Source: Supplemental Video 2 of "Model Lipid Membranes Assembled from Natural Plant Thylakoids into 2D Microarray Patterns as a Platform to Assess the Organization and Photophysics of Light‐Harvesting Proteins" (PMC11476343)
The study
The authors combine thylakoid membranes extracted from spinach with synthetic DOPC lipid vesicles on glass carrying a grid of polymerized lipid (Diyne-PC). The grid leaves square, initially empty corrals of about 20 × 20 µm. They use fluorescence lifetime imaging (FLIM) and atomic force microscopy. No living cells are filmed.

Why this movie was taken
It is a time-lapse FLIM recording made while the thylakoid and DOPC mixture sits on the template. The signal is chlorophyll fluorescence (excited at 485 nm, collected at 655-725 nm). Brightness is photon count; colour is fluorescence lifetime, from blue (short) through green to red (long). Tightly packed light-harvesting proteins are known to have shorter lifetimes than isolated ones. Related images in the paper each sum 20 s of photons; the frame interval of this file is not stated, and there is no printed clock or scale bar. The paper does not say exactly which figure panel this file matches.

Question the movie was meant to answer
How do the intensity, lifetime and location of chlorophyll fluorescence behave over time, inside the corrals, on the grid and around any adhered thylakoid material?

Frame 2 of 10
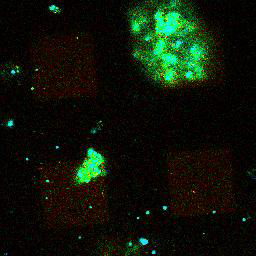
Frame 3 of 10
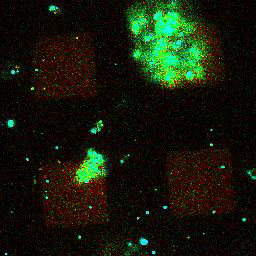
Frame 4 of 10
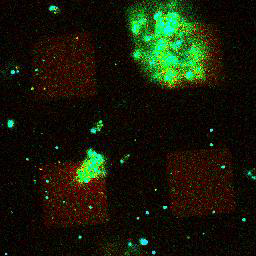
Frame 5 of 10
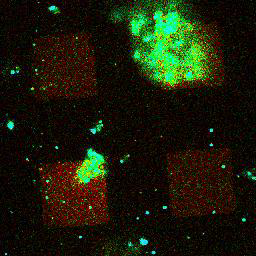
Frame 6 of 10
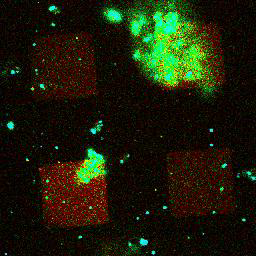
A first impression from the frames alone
Long-lifetime chlorophyll signal spreads through one confined bilayer from a contacting thylakoid piece, then levels off. Seen: this corral matches the other open corrals in frames 1-2. A gradient falling away from the piece appears in frame 3, is clear by frame 5, and flattens by frames 9-10, leaving the corral about twice as bright as those without a piece. The neighbouring grid stays dark and the lifetime stays long. Inference: the piece exchanges material with the bilayer at its edge, the material diffuses laterally, and loading ends when the bilayer balances the edge or the releasable pool runs out. The background describes a thylakoid-DOPC mixture forming bilayer, not a single stack acting as a lasting source for one corral.

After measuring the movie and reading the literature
Photosynthetic protein spreads from plant membrane into corral
In three of three corrals already carrying a large lump of plant photosynthetic membrane when signal first appeared, the square of artificial membrane filled with extra long-lifetime chlorophyll signal, an effect the authors themselves report and illustrate; three lumps that landed later did not cause it.

The event is real, but it is the authors' own finding. Two tests it needs, bleaching the filled corral and fitting raw counts, cannot be run on these files, and one measurement narrows the claim: three lumps that landed late in Video 1 did not fill their corrals.

In the named corral, long-lifetime chlorophyll signal rises from 17 to 89 display units, while two open corrals reach about 29 by frame 3 and end at 30-36. The ratio goes from 1.34 to 2.65. Brightness falls with distance from the piece; the slope peaks in frames 4-5 and shrinks to under a third of that by frames 9-10, with no such slope in the open corrals. Two details in the first report are wrong: the corral is already brighter and graded in frames 1-2, and filling slows without stopping.

It is not glare. Grid equally close to the piece hardly changes, and few pixels saturate.

Counting both movies, three of three corrals with a large piece present from the first visible signal gain extra red signal: this one, the upper-right corral under the big aggregate, and the lower-right corral of Video 1. A distance gradient could be measured in two. In Video 1 three other corrals received large pieces after they had plateaued, and none brightened clearly. So overlap alone is not sufficient.

The likeliest cause is that an early piece becomes joined to the bilayer while it forms and feeds mobile proteins into it, the polymer grid acting as a wall. This is inferred. A simple diffusion model gives a plausible rate but a poor fit, and a scaled fixed shape with more parameters fits better, though also poorly. A spreading membrane edge may contribute. Late pieces might simply not touch the surface. Whether the slowdown is balance or a drained supply is unknown.

The paper states that fluorescence spreads from large adhered thylakoids, calls them reservoirs, and invokes diffusion towards equilibrium. Fig. 4e shows a piece filling one corral beside a dim neighbour. Fig. S7 shows that thylakoids added to preformed bilayers wash away, Fig. S8 that lipid arrives before chlorophyll, and Fig. S9 that the proteins move. What remains is a single-corral profile and a small early-versus-late contrast within one movie, three corrals each, which fits the authors' own model. I score it low.

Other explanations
1. Stray light or halo of the piece: about 2%. Against: grid at equal distance stays dark (2 of 2 corrals measured), and piece brightness hardly changes (178->199) while the corral rises fivefold. 
2. Uniform loading from solution, faster by chance in these corrals: about 5%. For: corrals without a large piece differ (Video 1 BL 74 vs 55). Against: gradient from the piece, absent in 2 of 2 open corrals after frame 2. 
3. A spreading bilayer edge carrying protein out of the piece, rather than diffusion in an existing bilayer: about 25% as a main contributor. For: early pieces work and late pieces do not (3 of 3 vs 0 of 3), and the paper requires a developing DOPC edge. Against: the whole corral already has dim signal in frame 1, and labelled lipid is complete by 60-100 s in Fig. S8. 
4. Display saturation making the plateau: about 3%; <=0.2% saturated pixels. 
5. Supply exhaustion: open; piece stays near display saturation and its area does not shrink (662->782), so loss could be hidden.

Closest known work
PMC11476343 (opened; the source) is the nearest: same phenomenon, same explanation, same open-neighbour comparison (Fig. 4e), and a separate control for late addition (Fig. S7C,D). Left over: the distance profile, the 2.65x ratio, and the early/late contrast inside one movie. 
PMC5680215 (opened at passages): native plasma membrane vesicles ruptured to supported patches with mobile protein; no lasting source filling a closed corral. 
PMC6510758 (abstract opening only): bilayers swelling from a lipid reservoir; lipid, not photosynthetic protein. 
PMC6135645 (abstract opening only): LHCII lifetime against packing; supports the colour reading, no spreading.

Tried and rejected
Halo on the grid (rejected), clipping, gradient in open corrals (absent after frame 2), uniform filling (poor fit). D from filling: not reliable (poor fit, unknown interval, display values). The idea that any touching piece fills its corral: rejected, 0 of 3 late pieces. Upper-right corral has no distance profile because the aggregate covers most of it. Video 1 BR distance bins are unusable after frame 4-5 because new particles cover the corral. Five literature searches gave nothing closer than the source.

